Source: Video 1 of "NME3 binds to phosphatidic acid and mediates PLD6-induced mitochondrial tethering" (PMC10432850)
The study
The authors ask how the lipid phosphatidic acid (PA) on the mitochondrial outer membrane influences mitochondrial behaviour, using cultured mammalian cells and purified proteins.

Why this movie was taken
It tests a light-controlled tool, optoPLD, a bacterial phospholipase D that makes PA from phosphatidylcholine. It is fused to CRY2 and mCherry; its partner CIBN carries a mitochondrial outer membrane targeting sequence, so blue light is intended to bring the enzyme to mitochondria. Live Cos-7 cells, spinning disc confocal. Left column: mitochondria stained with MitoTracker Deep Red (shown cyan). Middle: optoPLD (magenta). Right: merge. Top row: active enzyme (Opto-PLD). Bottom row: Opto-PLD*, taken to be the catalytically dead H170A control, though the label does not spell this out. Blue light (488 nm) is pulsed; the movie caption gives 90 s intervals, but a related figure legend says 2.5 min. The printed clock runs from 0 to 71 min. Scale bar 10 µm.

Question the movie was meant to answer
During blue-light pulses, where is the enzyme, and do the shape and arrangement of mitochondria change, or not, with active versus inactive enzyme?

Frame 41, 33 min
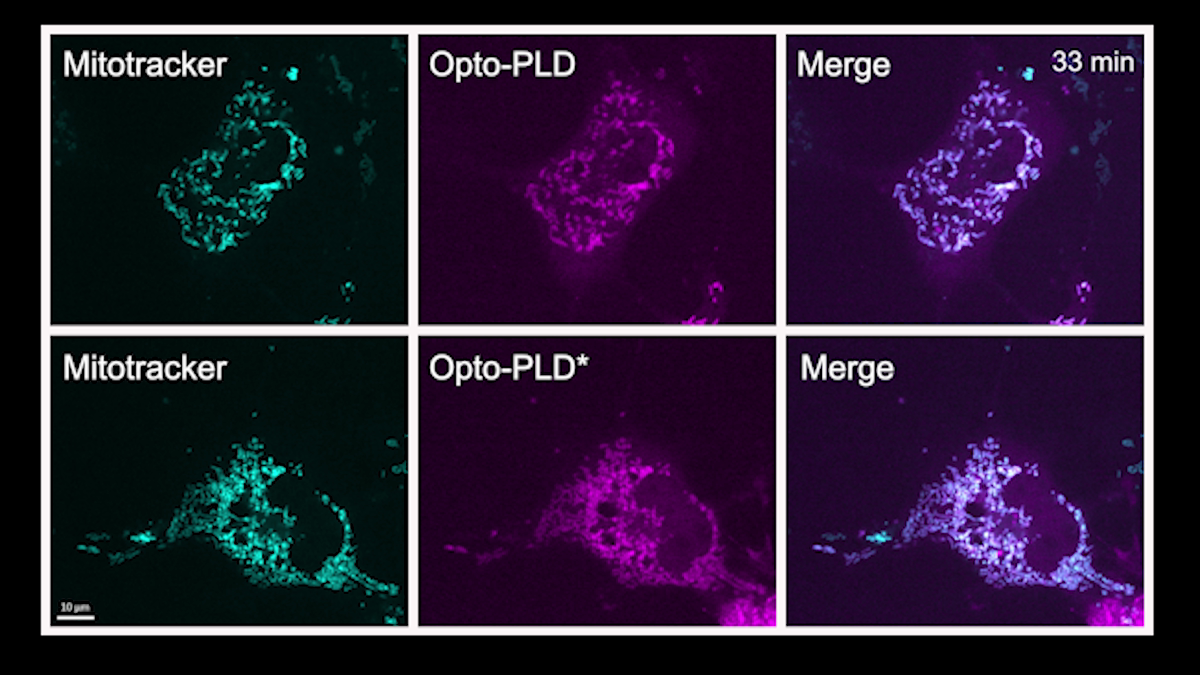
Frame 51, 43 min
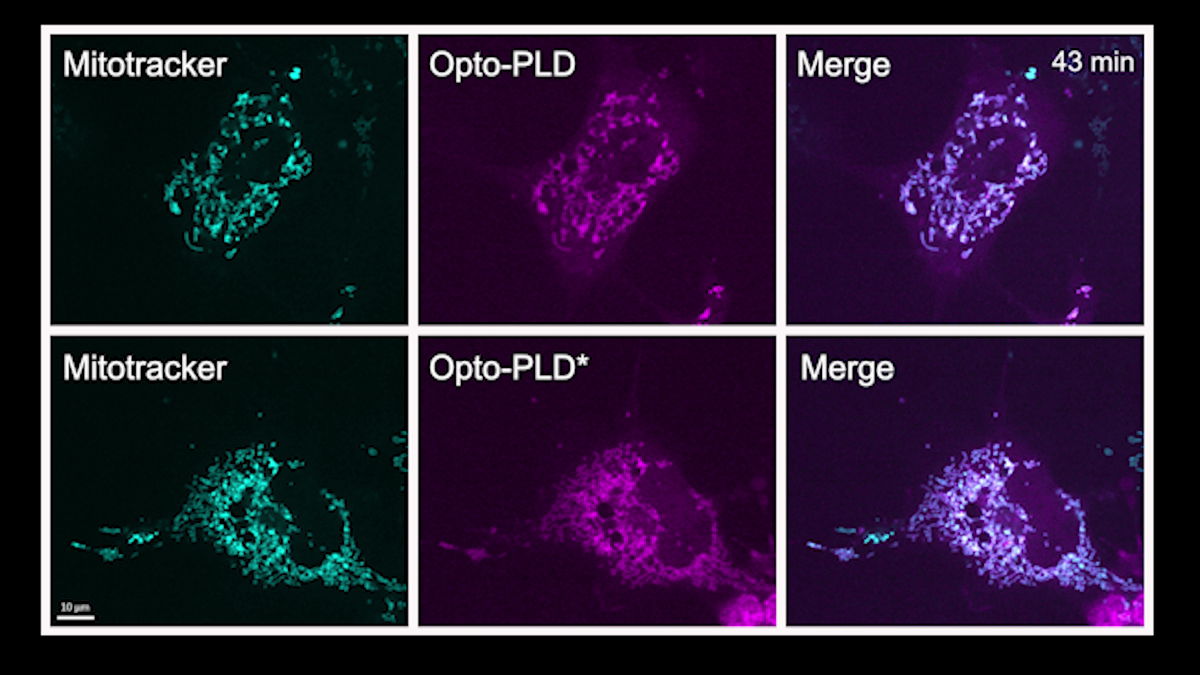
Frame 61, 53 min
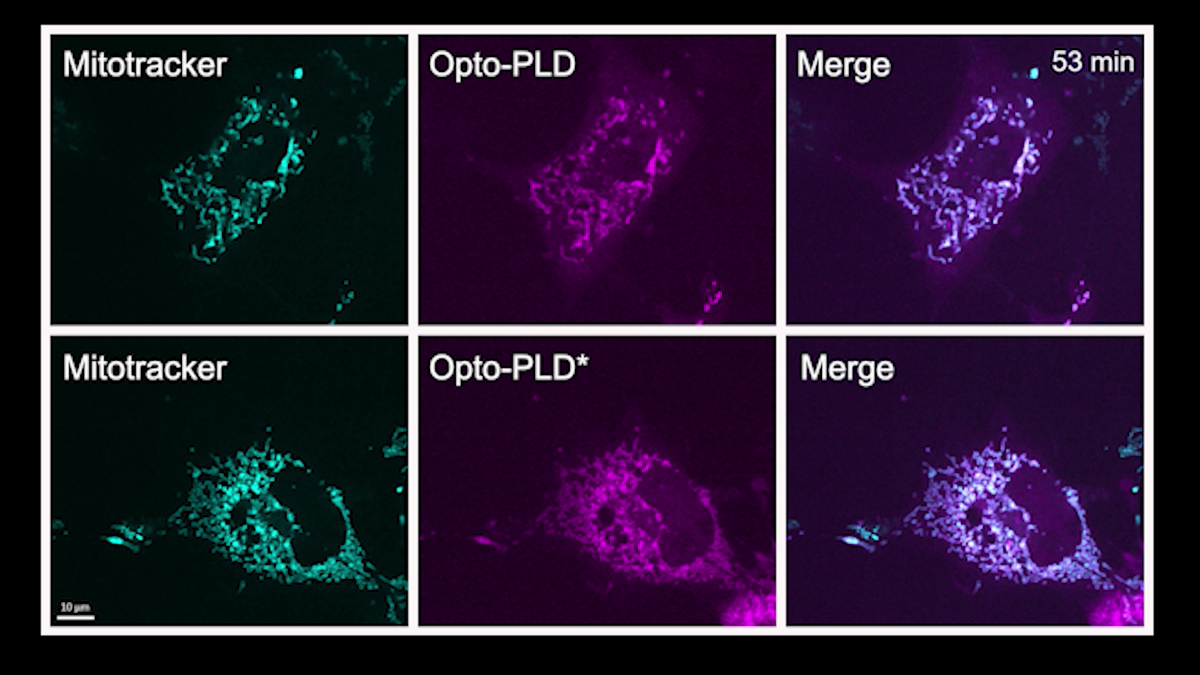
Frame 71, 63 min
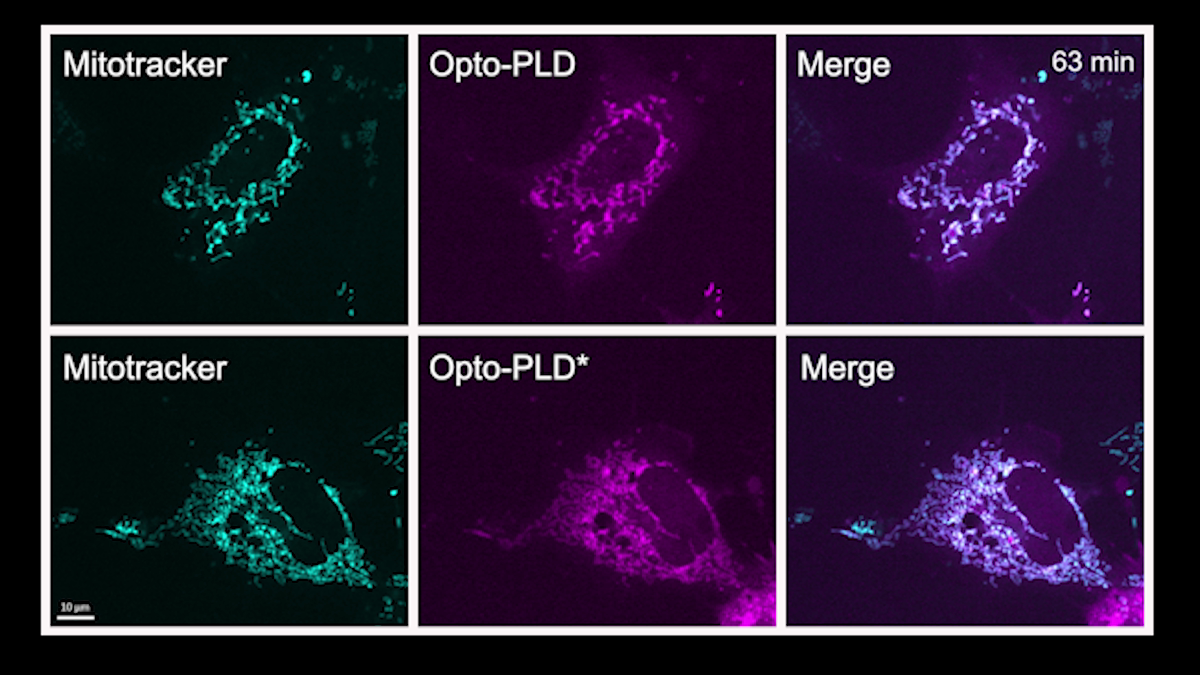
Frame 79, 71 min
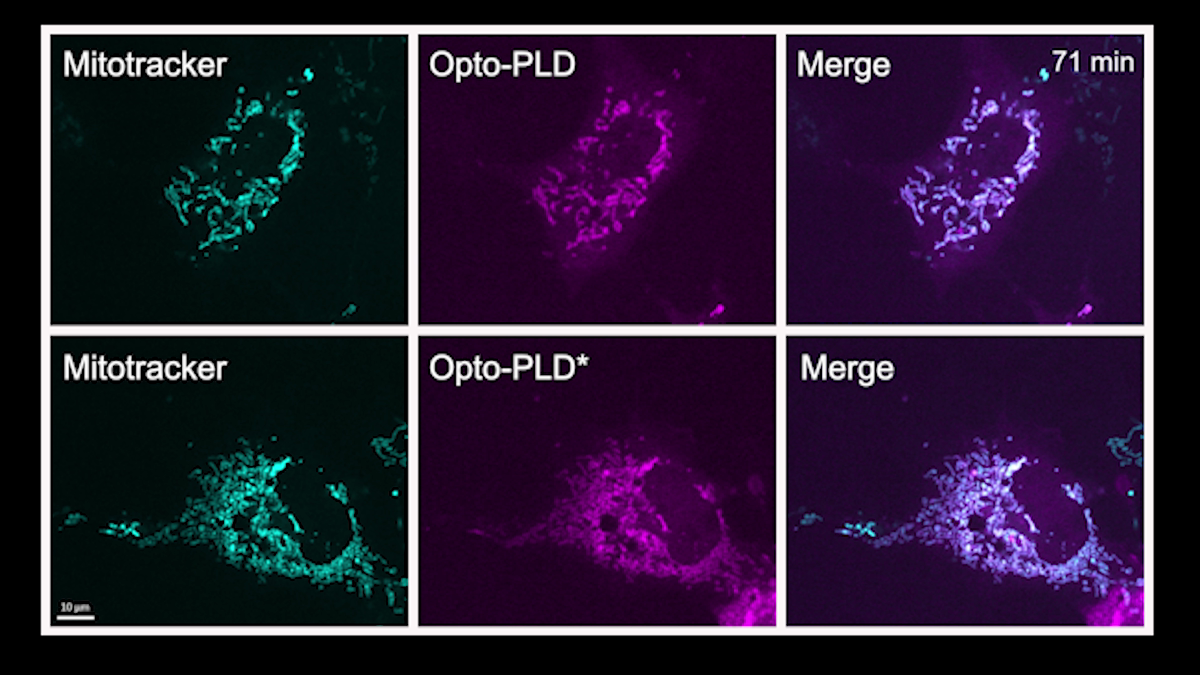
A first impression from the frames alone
Mitochondria repeatedly gather into coarse groups and separate again, without becoming a lasting elongated network. Seen: an arc at about 31-37 min, a wedge with winding tubules near 53 min, a nearly complete ring at 59-65 min and a thick band at 71 min. Each group later loosens into short, thick rods. Established: PA has been linked to fusion and to restraint of Drp1, and NME3 is reported to bind PA and tether mitochondria. Inference: the pattern fits outer-membrane adhesion that engages and releases without completing fusion. The alternative is undirected crowding seen through focus shifts. The control shows less coarse grouping, but there is only one cell of each.

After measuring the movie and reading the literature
Mitochondria crowd loosely; gather-and-release cycles not shown
In the one cell shown with the active lipid-making enzyme, mitochondria form changing clumps around the nucleus, but measurements show no repeated gather-and-release cycle, and the one control cell also draws its mitochondria inward.

The evidence against comes first. The claim needs four tests: that grouping rises in the named windows and falls between them; that the inactive cell lacks this; that contacts form and break; and that matrix contents do not mix. The first came out negative, the second did not separate the cells, and the last two cannot be run on this movie.

The movie offers 1 active and 1 inactive cell and 40 distinct time points. In the active cell the arc, winding tubules, near-ring and thick flank are visible, and no long network forms. But the named windows are no more grouped than the other late frames: largest-object share 0.163 against 0.168, and at the loosest threshold 0.199 against 0.262, opposite to the claim. Synthetic episodes that bridge 4-pixel gaps double this share, so moderate cycles would have shown; very weak ones would not. Slow fluctuation at the loosest threshold (0.34-0.51) is unexplained and disappears at mid threshold, where the inactive cell fluctuates as much. The right flank is occupied throughout. Dim frames at 29 and 35 min may add to apparent loosening.

I also tested my own alternative, slow perinuclear crowding, and it had to be narrowed. Object number falls in both cells. Mean distance to the nucleus falls in both, 17.5 to 16.5 µm active and 23.5 to 21.6 µm inactive, and the active ring-share rise depends on where the nuclear centre is placed. Only largest-object share moves in opposite directions, and only at some thresholds. So this pair does not show an enzyme-specific inward drift. Light stress is possible, with no unilluminated cell to test it.

Mechanism is untested. After one interval a mitochondrial mask overlaps itself by 47%, with 22% expected from crowding, so contact partners cannot be followed. PA, NME3 and matrix mixing are not imaged in this movie.

The source paper already reports mild clustering under active optoPLD, with these cells in Fig. S3 and a many-cell plot in Fig. 3B. A referee saw no clear aggregation and the authors accepted 'mild' and 'partially clustering'. Fig. 4D shows that contacts often part without fusing even with TOM20-GFP, and that NME3 lengthens them. Stable tethering without fusion is known from a mitofusin variant.

Conclusion: shapes seen, cycles not shown in 1 of 1 active cell, adhesion mechanism unsupported. The likeliest reading is ordinary movement inside a loose crowd, sampled sparsely.

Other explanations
1) Focus or brightness change makes most apparent release: about 15%, may add to the above. FOR: dim frames; active-cell focus score falls with time (rho -0.88). AGAINST: detrended size measures correlate weakly with focus (-0.19 to -0.37 at low and mid thresholds, a check, which contained label fragments).
2) Light stress, or partial retraction or thinning of the lower edge, moves mitochondria inward: about 14%. FOR: 488 nm at 100% laser; inward drift in both illuminated cells; corner cytosol signal halves. AGAINST: active-cell outline area steady at about 1,900-2,400 µm2. No unilluminated cell is in the movie, so this is untested.
3) Reversible PA/NME3 adhesion without fusion: about 6%. FOR: unfused contacts are common in the paper. AGAINST: no detectable episodes; contacts, NME3 and matrix mixing not measurable here; in Fig. 4D early separation is more common with TOM20-GFP (63% of 38 contacts under 1 min) than with NME3 WT (32% of 41), so release is ordinary and NME3 lengthens contact.

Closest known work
Nearest: PMC10432850 (source, opened): reports clustering in these cells and, in separate cells, contacts that part without fusing (Fig. 4D). Left as new would be only repeated coarse grouping under optoPLD, which our tests do not support. PMC9568670 (opened passages): a mitofusin variant gives stable tethering and perinuclear clusters without fusion; same split of tethering from fusion, but stable and not PA driven. PMC3359327 (opened passages): paired fusion/fission including kiss-and-run in HeLa and MEF; single-mitochondrion events, no PA. PMC10979500 (opened passages): light-controlled PLD on organelles including mitochondria; passages concern lipid levels and AMPK. PMC7404397: abstract opening only, NME3 and fusion. PMC10501386, the journal commentary, could not be opened.

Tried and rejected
Withdrawn from my first version: perinuclear crowding as a feature of the active cell (ring share depends on centre placement, and the inactive cell drifts inward more consistently), and the use of a check to say that the control did not contract. Failed: automatic nuclear centre ended at search-box edges, so a check distances were discarded. Label masking: a check kept label fragments; a check shows a sliver of one letter still in the active-cell mask, a small constant object. Absolute grouping was not compared between cells because the control is much denser. Not runnable here: contact tracking (2-min sampling), z-stacks, matrix mixing, NME3 depletion, replicate optoPLD cells, unilluminated control.

